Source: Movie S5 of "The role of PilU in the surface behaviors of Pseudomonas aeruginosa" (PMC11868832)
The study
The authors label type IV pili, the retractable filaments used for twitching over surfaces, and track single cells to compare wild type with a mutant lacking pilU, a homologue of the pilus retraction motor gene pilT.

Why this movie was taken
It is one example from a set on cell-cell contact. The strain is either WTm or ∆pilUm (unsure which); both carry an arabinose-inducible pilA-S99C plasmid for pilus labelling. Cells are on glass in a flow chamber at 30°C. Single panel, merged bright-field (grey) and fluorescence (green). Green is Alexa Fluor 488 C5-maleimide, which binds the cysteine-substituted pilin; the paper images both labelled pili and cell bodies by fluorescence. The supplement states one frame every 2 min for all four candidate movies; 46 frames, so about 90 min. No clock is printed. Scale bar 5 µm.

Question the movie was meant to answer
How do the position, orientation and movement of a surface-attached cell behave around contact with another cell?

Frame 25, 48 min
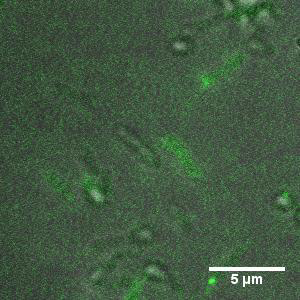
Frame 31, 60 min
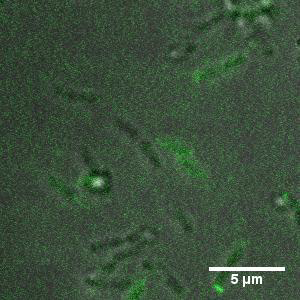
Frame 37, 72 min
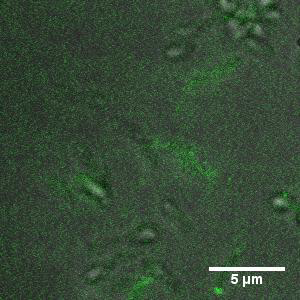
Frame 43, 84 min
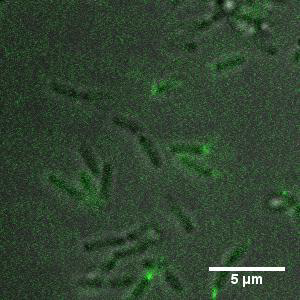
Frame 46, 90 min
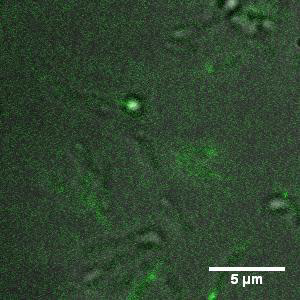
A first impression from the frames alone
Freshly divided cell travels with its old, pilin-rich pole leading, then stands upright close to a neighbour's raised pole. Seen: two halves lie end to end until about 78 min. The outer one then leaves, is tilted at 80 min, flatter at 84 min, and by 90 min is a round bright body with label toward the neighbour's pole, about 1 µm or less away. The leading pole is the one opposite the septum, so it is the old pole that carried a tail from the start. Known: P. aeruginosa can crawl flat or walk upright with type IV pili. Inference: pili may have caught the neighbour or the glass beside it and levered the body up. The event matches the paper's touch-upright idea, but it may occur before the bodies touch, which would make it pilus-range sensing or tethering. Contact, filament and strain are unresolved.

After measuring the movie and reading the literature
Newly divided bacterium crawls away, then stands up
One bacterium that had just separated from its sister moved about 4 µm over glass with its labelled end in front, was already tilted when it left, and in the last frame stood on end 1 to 1.5 µm from another cell; why it stood up was not tested.

The decisive tests are missing. Whether a neighbour causes uprighting needs rates near and far from cells, by strain, and a visible pilus; these files cannot give either. What follows describes one cell.

After a rod divides beside the cluster, one daughter leaves, crosses about 4 µm of glass and finishes on end beside an unlabelled rod. The halves lie end to end at 74-76 min and the outer one is away by 80 min. Its label faces forward in 5 of 5 frames 41-45, on the pole opposite the septum. At 90 min it is a round body 2.75 times local background while flat cells stay faint.

Two parts of the first reading weaken. The flattening at 84 min may be focus, because the neighbour's raised end vanishes in the same frame. At 90 min the label centre is only 0.2 µm from the body centre, and the gap is 1.0 µm from the label edge but about 1.5 µm from the body.

Cause is untested. Tilt is first seen with the neighbour 3.8 µm away, farther than most measured ∆pilUm pili, so that neighbour probably did not start it. However, the sister was only about 2 µm away. In s005, 14 of 29 round-spot detections lie beyond 3 µm from any cell, and one upright cell lies flat after reaching others. Against this, 35 of 35 detections in s007 lie within 1.2 µm of a cell. These are repeated detections of few cells, of unprinted strain. I therefore put neighbour-independent tilting at about 0.5 and pilus contact at about 0.35; the first could pass into the second.

The contact-versus-pilus-range distinction is not new: Methods define touch by pili on another cell's body or pili. Figure 4B shows this field as the ∆pilUm touch-upright example, so this is Movie S7, and marks an earlier cell. The WTm example, s002, has 1 similar daughter, label in front, upright at a neighbour. Yet the authors' marked ∆pilUm daughter appears to move sister-facing end first, so old-pole lead is not a rule.

This is a real, unmarked extra example of a known behaviour. Figure 4B also suggests about 1 min per frame rather than 2 (by eye). Figures 3, 5 and 6 were not opened.

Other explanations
1. Pilus contact with the neighbour draws the cell upright (authors' touch-upright; the reader's inference), about 0.35. For: final gap 1-1.5 µm is within pilus length; similar s002 event; s007 35 of 35 near cells. Against: tilt already present 3.8 µm away; no filament; 1 frame. It could be the last step for a cell already tilted, which these data cannot separate.
2. Separation from the sister or flow lifts the free end, about 0.1. For: tilt appears in the first frame after separation; chamber flow 3 ml/h. Against: does not explain uprighting 10 min later; flow direction unknown.
3. Focus artefact or a different cell landing, about 0.05. Against: flat cells in frame 46 stay faint, and the label centroid moves only 0.5 µm from frame 45. For: 2 min interval, and focus does explain the apparent flattening at 84 min.

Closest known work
Nearest, opened: PMC11868832 (source). Same movie, same response class, touch defined by pili. What is left: this unmarked cell, and its division history and pole age.
PMC10519157 (passages opened): P. aeruginosa twitches with pili deployed at the leading pole and reverses on collision; no uprighting in the passages read.
PMC5385500 (passages opened): model of pilus motility; cites Gibiansky 2010 on walking upright by type IV pili, not itself opened.
PMC5515259 (abstract opening only): tracking of pilus-driven surface motility by nutrient.
PMC6581867 (abstract opening only): Caulobacter Tad pilus retraction sets cells upright after surface contact; other organism, pilus type and trigger.

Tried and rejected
Intermittent tilting (down at 84 min, up again): withdrawn, frame 43 differs in focus and the neighbour's raised end vanishes too. Distance at frame 43: rejected for the same reason. Disc shape in frame 46: script error, not measured. Automatic spot list in the main movie: too permissive in sharp frames. Spot counts in the 440-frame movies are frame detections, not cells; round spots may be swimmers, and the last s008 distance (0.9 µm) is probably its own halo, so no near/far rate or strain comparison is claimed. Old-pole lead is not general even here: in Figure 4B the authors' marked ∆pilUm cell appears to move with its sister-facing end forward (by eye). Searches found no closer paper on collision-induced standing.

